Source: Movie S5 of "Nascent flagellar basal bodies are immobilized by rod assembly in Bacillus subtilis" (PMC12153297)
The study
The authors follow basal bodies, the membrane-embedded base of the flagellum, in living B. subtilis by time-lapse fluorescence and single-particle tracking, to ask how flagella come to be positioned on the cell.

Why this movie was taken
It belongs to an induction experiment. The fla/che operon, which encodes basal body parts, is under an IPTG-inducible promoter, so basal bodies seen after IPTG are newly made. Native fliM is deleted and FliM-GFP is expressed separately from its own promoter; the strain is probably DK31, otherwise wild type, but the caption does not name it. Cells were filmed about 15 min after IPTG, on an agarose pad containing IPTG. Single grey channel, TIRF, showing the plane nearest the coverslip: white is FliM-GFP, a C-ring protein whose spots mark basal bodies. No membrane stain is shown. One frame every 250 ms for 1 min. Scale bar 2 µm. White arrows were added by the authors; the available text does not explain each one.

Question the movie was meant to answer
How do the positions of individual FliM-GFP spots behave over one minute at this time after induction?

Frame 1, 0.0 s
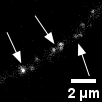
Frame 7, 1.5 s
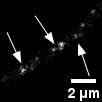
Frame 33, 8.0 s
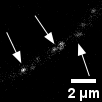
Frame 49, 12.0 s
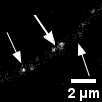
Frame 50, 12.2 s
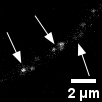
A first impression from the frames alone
Mobile and position-holding basal bodies coexist within a few hundred nm, about 15 min after induction. Seen: the left base, its dim neighbour, the faint base beyond it, the upper base of the middle mass and the two upper foci keep their sites within about 0.1 µm for the minute, while about four FliM-GFP particles shift 0.2-0.4 µm, some beside stationary ones. Stationary neighbours exclude stage drift. Established: FliM docks on the FliF/FliG base before the rod is complete, and a rod crossing the peptidoglycan should immobilise the structure. Inference: C-ring-bearing bases exist in at least two mechanical states at once, probably before and after anchoring, so position may be settled after the base has formed rather than where it nucleates. The rod is not visible here.

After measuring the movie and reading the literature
Still and moving flagellar bases sit side by side
In one bacterium filmed about 15 minutes after flagellum building was switched on, at least three of eleven new flagellar bases moved 0.2-0.3 µm while at least five stayed put, which is what the authors of the movie already reported.

What cannot be tested comes first. There is no rod or hook marker in this movie, and no second movie of the induction experiment, so neither the cause of holding nor a same-condition repeat can be checked.

What is seen is clear. In this one cell, three of eleven FliM-GFP spots end 0.22-0.30 µm from where they began, against a localisation error of about 0.01 µm. Five of eleven stay within 0.07 µm and show no measurable diffusion. A fourth mover beside the bright left base is visible but cannot be measured. Two more spots are ambiguous: under my version of the authors' threshold they would count as mobile, probably because one overlaps a neighbour and the other is dim. Common drift is at most 0.05 µm. The two middle movers give the same displacement whatever spot width is assumed. The observation stands; its 'few hundred nm' fits best the middle pair, about 0.33 µm apart.

Mixed fields also occur in wild type (one mover, six still neighbours) and in the flhG mutant, where one spot wanders for about 42 s and then locks. These are the two of two other fields I could check; the two channels of the rod-deficient field were too crowded to count.

The paper already says this. Its legend states that the arrows mark mobile basal bodies. Figure 3C plots the moving fraction falling after induction, and the model attributes capture to the rod. The supplementary images of the induction are static.

The first reader's link from 'still' to 'anchored' is only partly supported. Rod mutants do have more mobile bases at steady state. But soon after induction the flgC mutant looks like wild type, close to the reader's own refuting condition, and about 80% of bases remain immobile without a rod.

The timing is the one remainder. One spot moves and then holds. One holds for 21 s and then moves, which none of 5,000 constant-diffusion simulations reproduced at either of the two diffusion values tried. A second appears to hold for 42 s and then hop, but the brightness fitted to its group rises by about a quarter at that moment, while the raw sum rises about 4%, so an arriving particle may have been mistaken for it. That leaves one clear case and one doubtful case of release, in one cell, of a kind the authors already propose as speculation. I score the finding low.

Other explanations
1. Drift, focus or whole-cell movement. Against: common motion at most 0.05 µm, still spots interleave with movers. <2%.
2. Localisation noise or label swaps. For: A1 spikes, A2, and possibly R2. Against: M1, M3 and R1 shifts are visible in raw averages and independent of spot width for M1 and M3. <5% as the whole explanation.
3. An extra particle joins the middle group at 42-44 s, so M3's 'hop' is partly a swap. For: fitted group brightness rises by about a quarter at 42-44 s, M3 amplitude 98 to 142. Against: raw box sum rises only about 4% over 40-45 s and the group again shows about three parts afterwards. About 35% for M3; it does not touch R1 or M1's first step at 21-27 s.
4. Rod-independent holding (slow diffusion, membrane domains, corralling, pad or light effects). For: about 80% of rod-mutant bases are immobile and the authors list these causes. Against as sole cause: rod mutation raises mobility. About 50% as main cause here.
5. Movers are FliM clusters, not bases. Against: the S2-4 caption reports FliM and FliF co-localising in mobile spots, in another strain. About 5%.

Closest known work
PMC12153297 (opened; the source): same movie and same conclusion, mobile and immobile new bases with capture attributed to the rod. Left over: only single-particle timing within this cell. PMC12327844 (opened, passages only): FlhG and GpsB act at nascent C-rings and hooks and GpsB are mutually exclusive; FliM localisation by still imaging, nothing on mobility in the passages read. PMC5951861 (not opened): pauses in E. coli filament growth, a different process. E. coli bases with free and restricted diffusion are the source's reference 104; I did not find or read that paper. Searches: checks.

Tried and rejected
Rejected as explanations: drift, bleaching, duplicate frames, localisation noise and assumed spot width. Rejected as evidence: the change-point p values, which small drift also passes; A2's net displacement; the simple one-spot tracker, which called R2 mobile here, called S1 spots mobile that joint fitting shows still, and missed the arrowed S6 spot. Control: a directed track recovers the known stop in S6. Narrowed from my earlier draft: '4 of 4 movies' became 2 of 2 checkable fields. Not accepted: equating still spots with rod-anchored bases.

